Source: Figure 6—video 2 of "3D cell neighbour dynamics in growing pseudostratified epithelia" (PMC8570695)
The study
The authors use light-sheet microscopy and cell segmentation of mouse embryonic lung explants to ask how epithelial cells are shaped and arranged with their neighbours, from the apical to the basal side and over time.

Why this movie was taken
It is the live dataset from which cell outlines were segmented on the apical and basal surfaces. An E12.5 lung rudiment (Shh GFP-Cre/+; Rosa26 mTmG, no other treatment) was cultured in Matrigel inside a hollow agarose cylinder. Green is membrane-targeted GFP, in epithelial cells where Shh-driven Cre has acted; red is membrane-targeted tdTomato, in the surrounding mesenchyme. Single panel, both colours merged, apparently a 3D rendering. The caption says the top bud was used for quantification. Images were taken every 20 min; the caption gives 11 time points, and the printed clock runs from 0 to 180 min. Each time point is held for many movie frames. Scale bar 70 µm. It is a subset of a 10 h recording.

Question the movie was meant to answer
What happens to the shape and size of the epithelial buds, and to the surrounding tissue, over about 3 h in culture?

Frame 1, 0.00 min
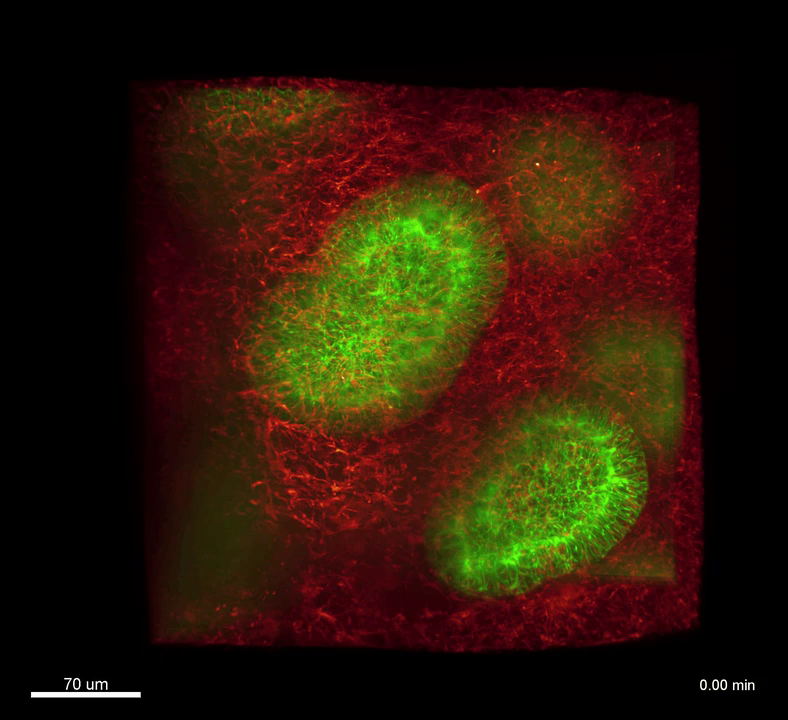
The embryonic lung grows as a branching epithelial tree inside loose mesenchyme, and this explant shows several of its bud tips. Each bud is a single pseudostratified layer around a lumen: tall, narrow cells span from an apical surface at the lumen to a basal surface on the basement membrane, with their nuclei at staggered heights. From other work, mesenchymal FGF10 promotes bud outgrowth and epithelial SHH signals back to restrain it [PMC3280966]; in pseudostratified layers nuclei also move apically to divide [PMC7342018], so cells must keep changing shape. The time course asks how buds and their cell outlines change as the tissue grows.

At the start, two buds are well resolved, the upper one roughly 190 by 120 µm, and fainter ones probably lie deeper or are cut by the volume's edge. Membrane GFP marks the recombined epithelium. Its fine radial lines at the bud rims, clearest in the lower bud, are lateral membranes of elongated cells; a bright band along their inner ends is probably the apical surface seen edge-on, and the mesh across the bud faces is cell outlines seen end-on. The upper bud has a waist about 5 µm deep on the flank facing away from the lower bud, which could be early branching or just its resting shape. Mesenchymal cells, marked by tdTomato, form a network of thin processes around and over the buds, so the epithelium appears intact and closely wrapped.

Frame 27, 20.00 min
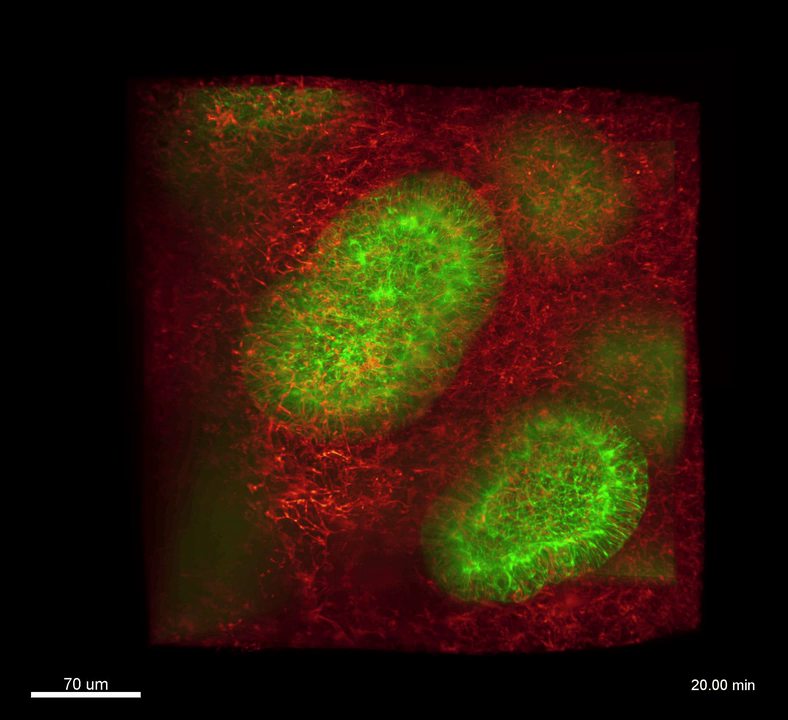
The mesenchyme is remodelling much faster than the buds change outline. In 20 minutes the tdTomato-marked processes below the upper bud and over its face have been so rearranged that few can be matched one to one. Mesenchymal cells are probably extending and retracting protrusions and crawling, although a small shift in the depth sampled could also swap which processes are seen. Such a mobile, loosely connected tissue could yield as the epithelium expands.

Both buds have begun to extend. The upper bud's lower end sits 4-6 µm further out and the lower bud's 2-4 µm, while a fainter neighbouring bud has hardly moved, so drift of the whole explant is an unlikely cause. The upper bud's waist is already shallower, about 3 µm deep, and the lower bud's outer flank shows a faint indentation. Within the epithelium the membrane-GFP mesh has changed about as thoroughly as the mesenchymal network, while the radial lateral membranes remain, so cells are probably adjusting their shapes within an intact layer, with the same reservation about depth. A few rounded outlines in the lower bud's rim, some already there at the start, might be cells swollen around their nuclei or rounding for division, but without a nuclear marker this stays open.

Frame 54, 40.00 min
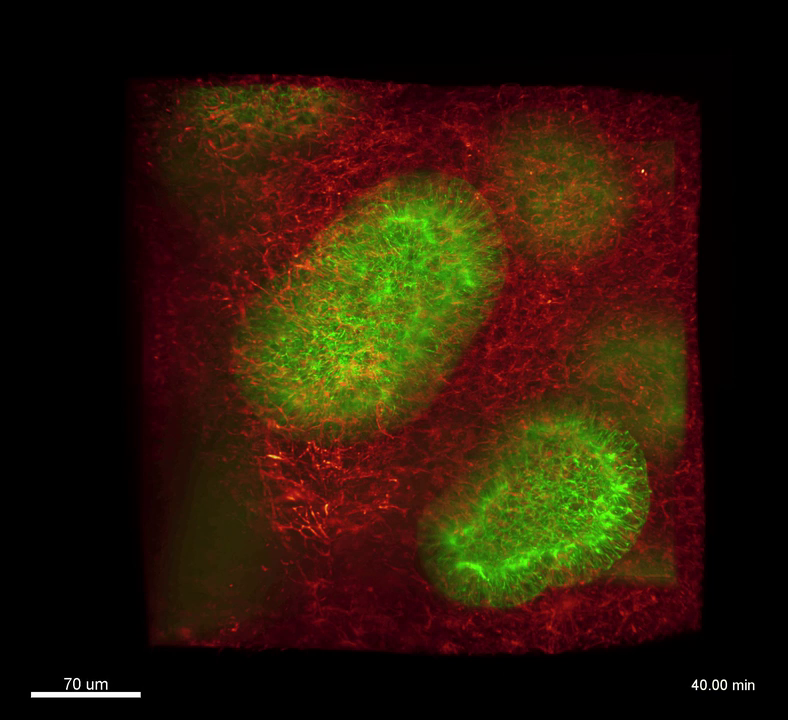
Both buds are growing rather than drifting with the explant. The lower end of the upper bud has moved another 3-4 µm into the mesenchyme while its opposite end stays put. The lower bud's outgrowing end has advanced by 2-4 µm, but its far margin has drawn back by about 2 µm, so part of this is the bud shifting within the tissue. Lumen pressure, cell division or cell rearrangement could each contribute, as could a small change in sampled depth. The upper bud's waist, on the flank facing away from the lower bud, has almost flattened as that flank bulges outward, which weakens the idea of an early branch point there. The indentation in the lower bud's outer flank is now about 5 µm deep.

In the lower bud, membrane GFP still marks the bright, probably apical band along the inner ends of the radial lateral membranes, and the band now has a sharp bright stretch inside the advancing end. Crowded narrow cell ends meeting the lumen would look like this when seen edge-on; apical constriction is possible but not shown.

Mesenchymal cells keep rearranging their tdTomato-marked processes, including a curved one now at the upper bud's lower margin, yet still fill the space between buds, as a yielding tissue would.

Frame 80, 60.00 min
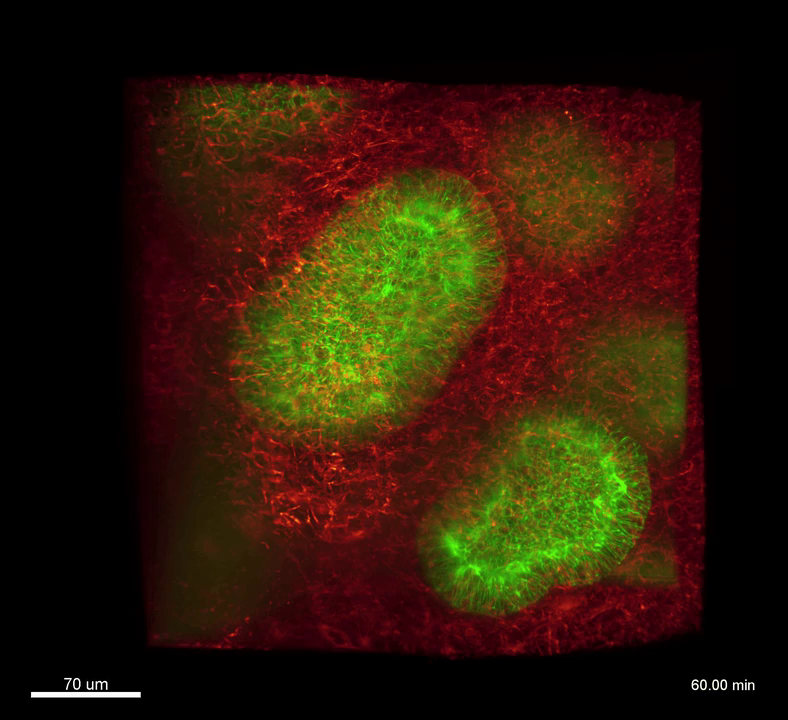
The lower bud is expanding unevenly, which is how a rounded tip begins to take on a lobed shape. Its outer margin has advanced 2-4 µm into the mesenchyme, while the flank facing the upper bud has barely moved and now dips slightly. The indentation beside the advancing lobe has deepened by about 3-4 µm. The apical band of membrane GFP curves roughly with the lobe, and radial lateral membranes still span the wall, so the whole layer is probably bending intact. This could be an early cleft or just local bulging.

The upper bud's lower end has advanced another 3-4 µm, close to its rate over the previous intervals, so its growth looks steady. Its waist has now flattened away. The bright inner band near its opposite end, visible since the start, is probably apical surface seen edge-on.

Below that bud, mesenchymal cells have replaced the long branched tdTomato-marked processes with shorter segments, and the curved one at its margin is gone, so remodelling continues.

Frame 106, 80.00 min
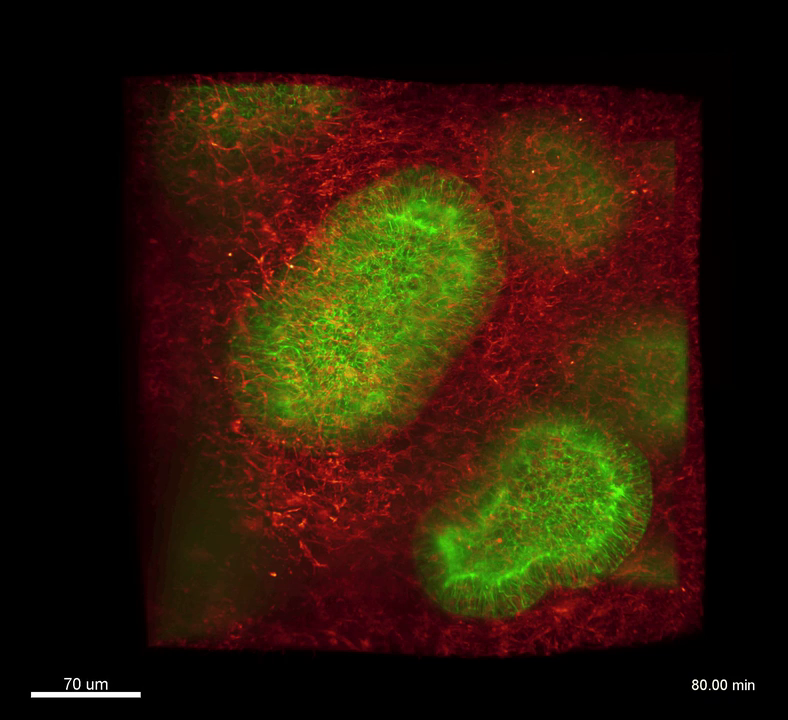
The lower bud's new lobe is persisting and growing, so reshaping of the epithelial wall now seems more likely than a passing bulge. Its tip has advanced another 4-6 µm, the largest step so far, and the indentation beside it remains and is slightly deeper. Membrane GFP along the inner ends of the lateral membranes has sharpened from a patchy band into a thin, nearly continuous line on the lobe's outer side, probably the apical surface seen edge-on. That line now reaches further into the lobe but still bends inward opposite the indentation, suggesting that the lumen is extending with the outgrowth. A slightly different sampled depth could also sharpen and shift it, so neither apical constriction nor wall thinning can be claimed.

The upper bud's lower end also sits about 3 µm further out, so it continues to elongate at a steady pace. Mesenchymal cells have again rearranged their tdTomato-marked processes below it, yet no gap opens around either bud, so the mesenchyme keeps accommodating their growth.

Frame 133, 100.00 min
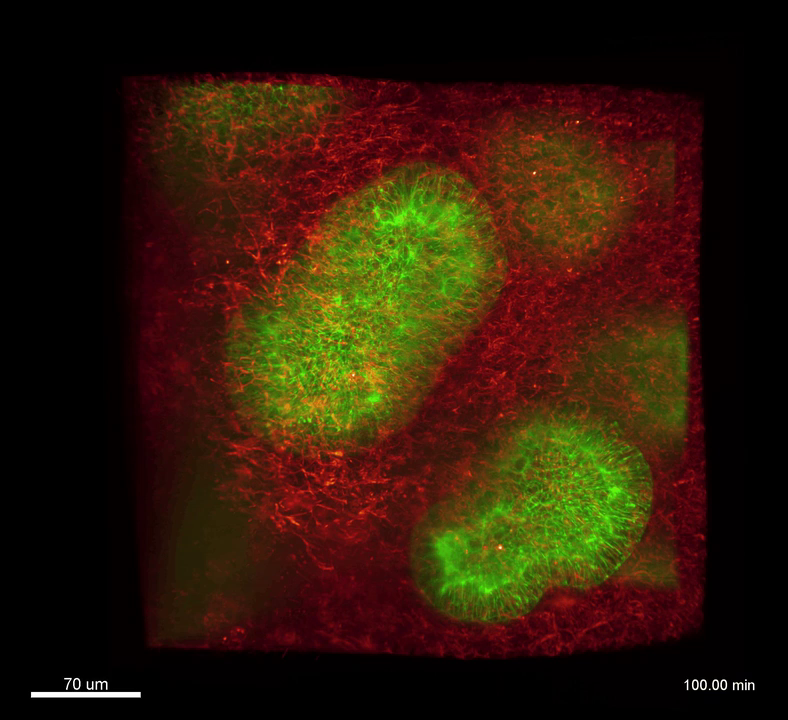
The lower bud is becoming two-lobed, which now favours an early cleft over local bulging. Its lobe has pushed another 2-4 µm into the mesenchyme, while the bud's far margin has held still. The indentation between them has become a distinct notch, 11-14 µm deep, with tdTomato-marked mesenchyme beside it, and the flank facing the upper bud also dips by about 5 µm, so the lobe is joined to the bud by a slight neck. Radial lateral membranes still run to the basal edge on both sides, so the epithelium is probably folding as a continuous layer. Whether the mesenchyme holds the notch back or simply fills it is unresolved. The thin apical line seen at 80 min has broken up into a patchy band, so its sharpening was probably a matter of sampled depth and cannot be used to track the lumen.

The upper bud has swelled by 2-4 µm at both ends. Its flank facing the lower bud has drawn in by about 3 µm and is now slightly concave, a new fold on the side opposite the original waist. A shallow dip has also returned at the old waist, but there the ends swelled past the flank rather than the flank retreating.

Below it, mesenchymal cells have rearranged most processes, but one long, hooked process persists, so turnover is not uniform.

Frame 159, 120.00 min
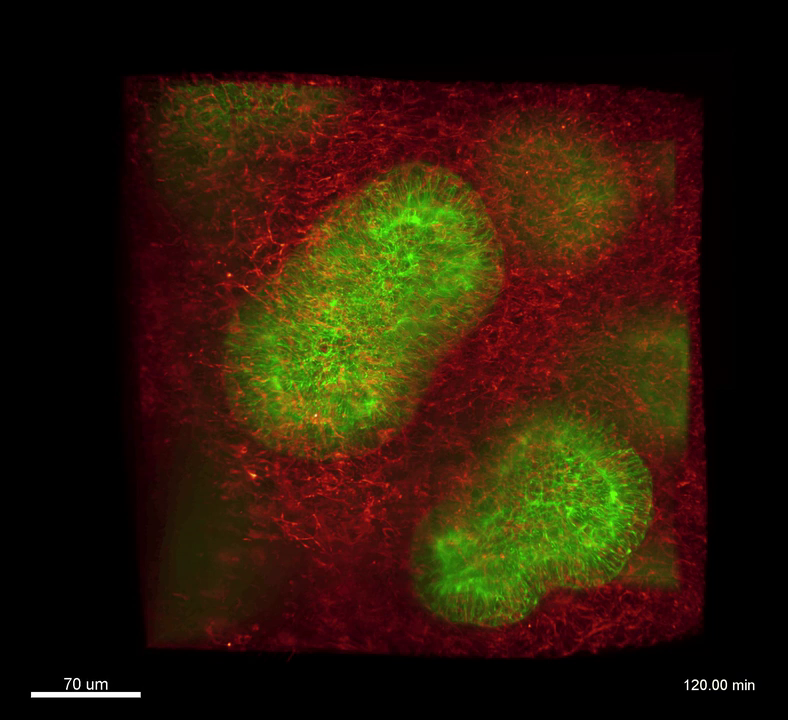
The upper bud is reshaping rather than simply swelling. Its lower end has pushed another 3-4 µm into the mesenchyme, while the flank facing the lower bud has drawn in by about 3 µm, nearly doubling the depth of its new fold to 7-8 µm. The original waist on the opposite flank has not deepened with it, so the bud is curving rather than pinching evenly. The margin at its other end has moved back by 1-2 µm, so the swelling there at 100 min was not sustained. A rigid shift would not leave the top and outer margins in place, but a change in sampled depth could contribute. Epithelial cells may be rearranging or bending the wall; early branching is again plausible.

The lower bud's lobe has advanced only 2-3 µm, yet the notch beside it is slightly deeper and still filled by mesenchyme, supporting an early cleft. Membrane GFP shows radial lateral membranes on both sides, so the epithelium still appears continuous.

Below the upper bud, the hooked mesenchymal process is no longer recognisable, and shorter tdTomato-marked segments occupy the area, with no gap at the advancing end.

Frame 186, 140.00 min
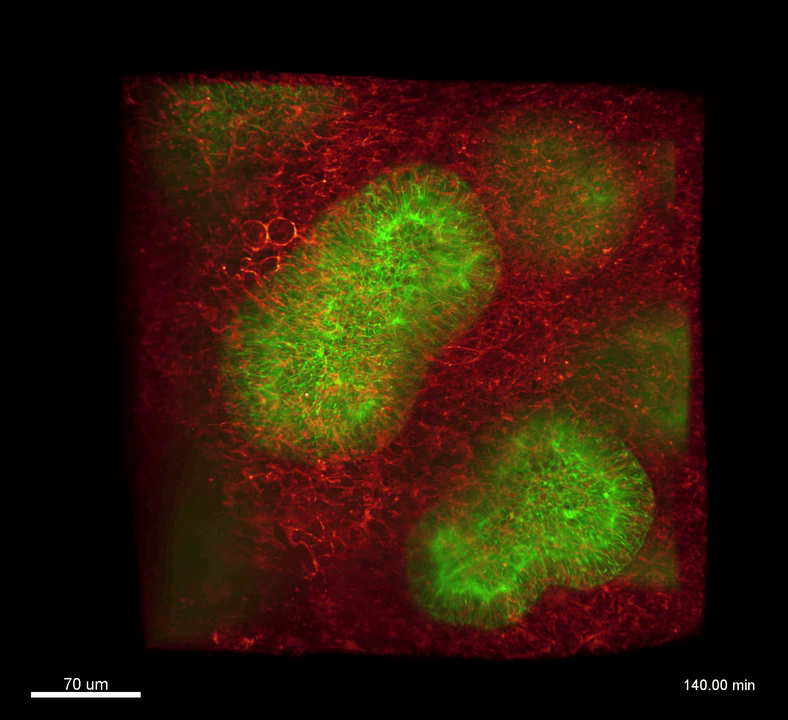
Some mesenchymal cells are changing overall shape as well as their processes: beside the upper bud's outer flank, two smooth, touching, tdTomato-outlined spheres, each about 16-18 µm across, have appeared where 20 minutes ago there were branched processes and partial arcs, with smaller rounded outlines just below them. They could be daughters of a recent division, which would fit a growing mesenchyme, but they are large for that and no mother cell or furrow was seen. Two neighbours rounding up together, or swollen, blebbing cells, remain possible.

The upper bud continues to lengthen and bend together. Its lower end has advanced another 2-4 µm, and the flank facing the lower bud has drawn in by 3-5 µm and become more angular. A long, lens-shaped tdTomato outline now lies against that fold, but its contact does not show that it pulls or constrains the wall.

The lower bud's lobe has advanced only 1-2 µm, its slowest step so far, and its notch persists, further supporting a cleft. Membrane GFP again marks a bright, probably apical band in the lobe, with radial lateral membranes outside it, so the layer still looks continuous.

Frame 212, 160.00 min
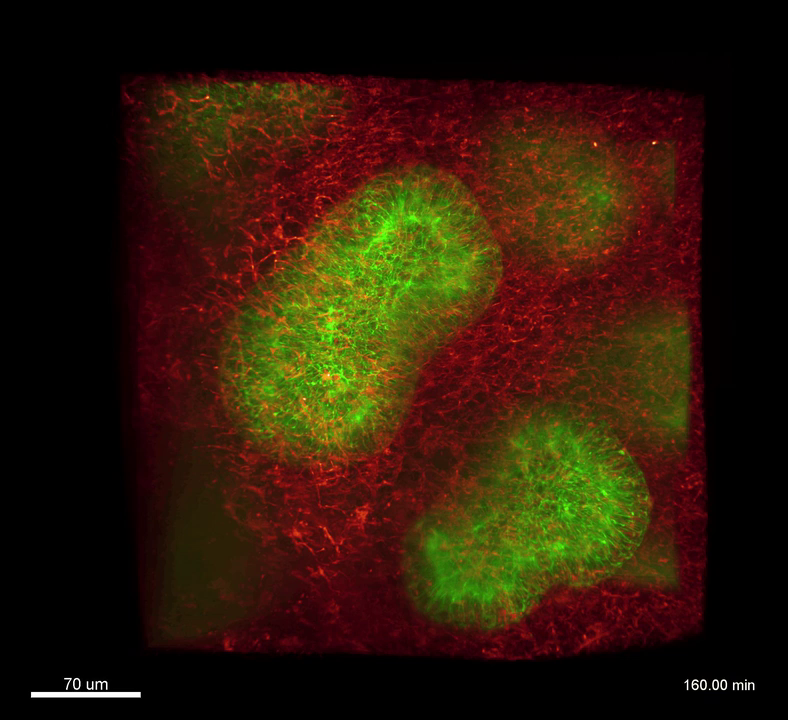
The smooth spheres beside the upper bud were short-lived. Neither keeps its closed, bright outline, and straight tdTomato-marked processes now cross the site, although weak arcs still frame a cell-sized space where one sphere lay and a new arc, about 10-12 µm wide, has appeared closer to the bud. Two daughters spreading after division would fit this timing, and the loss argues against lasting swelling, but the cells could also have moved away or partly out of the sampled depth, so division is unproven.

The upper bud's wall is still bending: the fold on the flank facing the lower bud is now 12-13 µm deep, about 3-4 µm more, while the bud's ends have barely moved. The lens-shaped outline that lay against the fold is no longer recognisable, yet the fold remains, so that cell was probably not needed to hold it.

The lower bud's lobe has crept forward by about 1-2 µm. Its notch looks wider because the margin just beyond it has drawn in by 2-3 µm, but the notch is about as deep as before, so the cleft has paused rather than reversed. Sampled depth could contribute. Radial lateral membranes, marked by membrane GFP, still reach the basal edge, so the epithelium appears intact.

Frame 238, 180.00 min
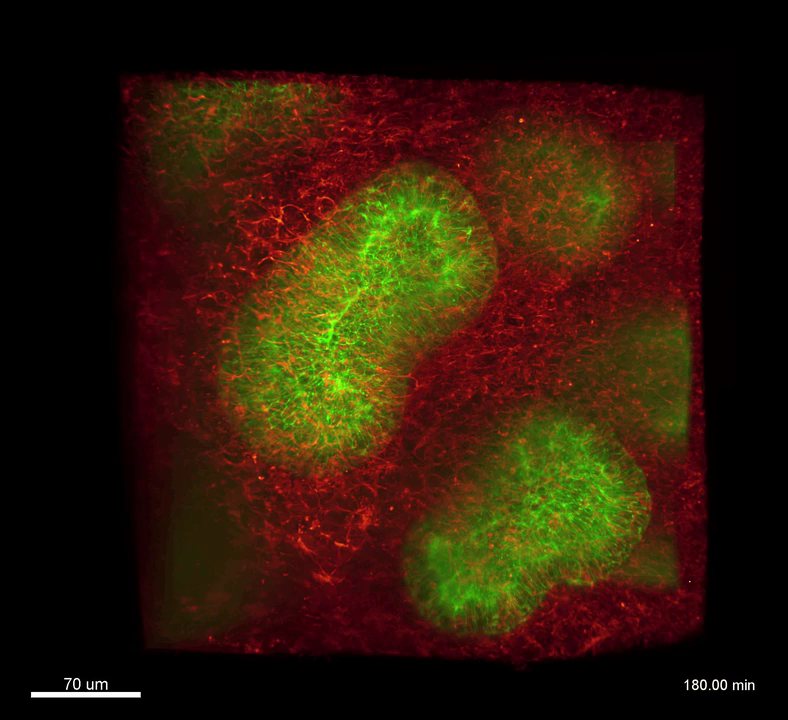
The upper bud ends this interval more strongly bent. Its lower end has advanced 2-4 µm while the fold on the flank facing the lower bud has deepened by about 3 µm to some 15 µm. Since its projected area is no longer growing, the epithelium is probably redistributing around a fold more than expanding. Membrane GFP now marks a thin, bright line along the bud's middle, extending a shorter stretch seen near its far end at 160 min, with lateral membranes fanning out to the outer flank. It is probably apical membrane lining a narrow lumen, seen edge-on; in other embryonic lungs, epithelial tubes have closely apposed apical sides and narrow lumens [PMC8126414]. Sampled depth may explain part of its appearance, and new constriction is not shown.

The lower bud's notch remains and its lobe sits 2-3 µm further out. Over 3 h, this supports an early cleft, though not a completed branch.

Beside the upper bud, mesenchymal cells again form rounded tdTomato outlines, one about 12 µm across completing the arc that was there at 160 min. Recurrent rounding weakens the case that the earlier pair were daughters, while the mesenchyme still fills both folds.

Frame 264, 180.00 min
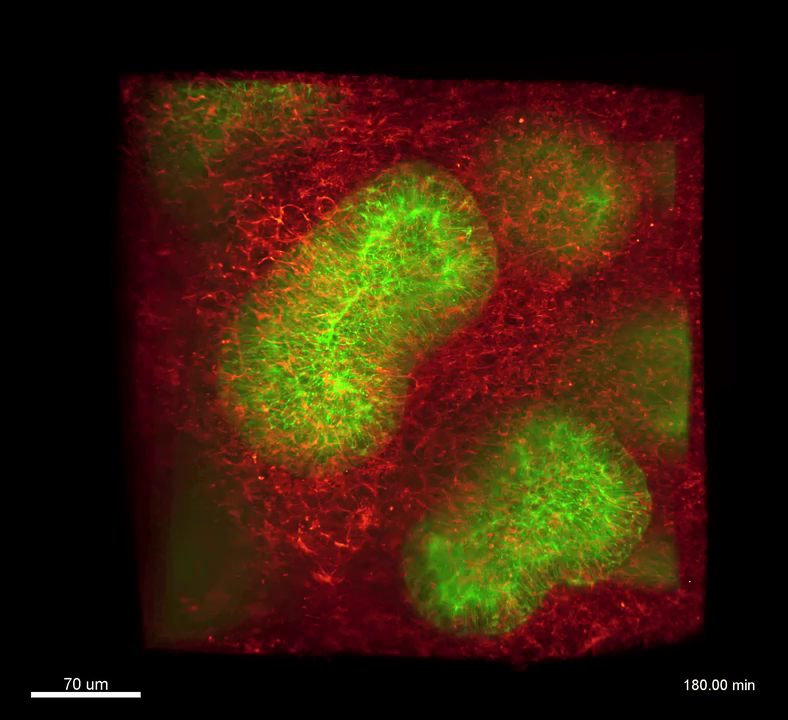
The tissue has not moved on: the clock still reads 180 min, and this is the same time point held. The upper bud's fold, its thin, probably apical line of membrane GFP, the lower bud's notch and the rounded mesenchymal outlines all coincide with the previous view.

Both markers look brighter here with no time elapsed, so this rise is a display change and not more membrane GFP or tdTomato. Because bud margins and the epithelial mesh keep their pattern through it, the few-micrometre changes and the renewal of the mesh between earlier time points are unlikely to come from the display. The mesh change at 20 min therefore stands, though it could reflect cells adjusting their shapes, a change in sampled depth, or both.

The 3 h outcome stands: both epithelial buds have bent and grown modestly as apparently continuous layers within a mesenchyme that keeps rearranging around them. Whether cell division, neighbour exchange or lumen pressure drives this cannot be told from the outlines alone.

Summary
The embryonic lung grows as a branching epithelial tube within loose mesenchyme. In each bud, tall cells span one pseudostratified layer from lumen to basement membrane, so reshaping that wall reshapes the bud. From other work, FGF10 from the mesenchyme promotes outgrowth [PMC3280966].

At 0 min the upper bud was an oval with a shallow waist on its outer flank, and the lower bud was a nearly smooth oval. A faint indentation appeared in the lower bud's outer flank by 20-40 min, had deepened beside a bulging lobe by 60 min, and was a distinct notch by 100 min. It deepened to roughly 14-19 µm, with a pause at 160 min, and a shallower dip on the opposite flank gave the lobe a slight neck. The upper bud lengthened mainly at one end and lost its original waist by 40-60 min. Its flank facing the lower bud drew inward gradually, was visibly concave by 100-120 min, and left the bud bean-shaped, with a fold about 15 µm deep, at 180 min.

Radial membrane-GFP lines reached the basal edge wherever resolved, so the wall apparently bent as a continuous layer. Mesenchymal cells changed their tdTomato-marked processes at every interval, yet no gap opened around either bud. Division, neighbour exchange and lumen pressure could all contribute; none was seen directly.

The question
The movie answers partly. Bud shape is answered well: comparing 0, 60, 100 and 180 min, two ovals become a notched bud and a folded bud. One end of each advanced roughly 20-28 µm, at a fairly steady pace in the upper bud. The upper bud's opposite end stayed within a few micrometres, its longest dimension gained about 25 µm, and its projected area rose by about 16%, nearly all by 120 min, after which the fold deepened at almost constant area. The lower bud's far margin drew back by several micrometres, so part of its advance was a shift of the whole bud. The imaged block's edges also spread by about 3%, so perspective or depth may inflate these sizes; true volume and surface area remain unknown. In the paper's 10 h recording this movie covers 400-580 min, and both fold and notch are still present at 600 min.

The surrounding mesenchyme stayed closely applied, filled both folds and rearranged much faster than bud outlines changed. The fine epithelial mesh was renewed about as thoroughly between time points, so the mesenchyme cannot be called more dynamic at the cell scale. Whether it shapes the buds or merely yields is not answered. Individual epithelial cell shapes need the segmented data.

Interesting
1. The upper bud's final fold formed on a flank that was nearly straight at 0 min, whereas the early waist lay on the opposite flank and flattened as that flank moved outward by about 12 µm. The whole middle of the bud thus moved away from the lower bud: it curved rather than pinched. The wall may be bending actively, or unequal growth may be curving it. The shape change is fairly certain, the cause is not. Tracking wall curvature and cell outlines while inhibiting myosin or proliferation would test this.

2. Both buds advanced most toward the same side of the explant. A shared FGF10 source or tissue flow could explain this. A faint neighbouring bud hardly moved, which argues against drift of the whole explant, but the lower bud partly shifted as a body and the imaged block's edge also spread on one of the sides toward which the buds grew. Confidence is low to moderate with only two buds. Fiducial beads, an *Fgf10* reporter and FGFR inhibition would help.

3. Smooth rounded mesenchymal outlines appeared beside the upper bud at 140 min, were reduced to partial arcs at 160 min, and included a closed ring again at 180 min. They may reflect division, blebbing or changing depth; confidence is low. A nuclear reporter, a death dye and faster imaging would distinguish these.

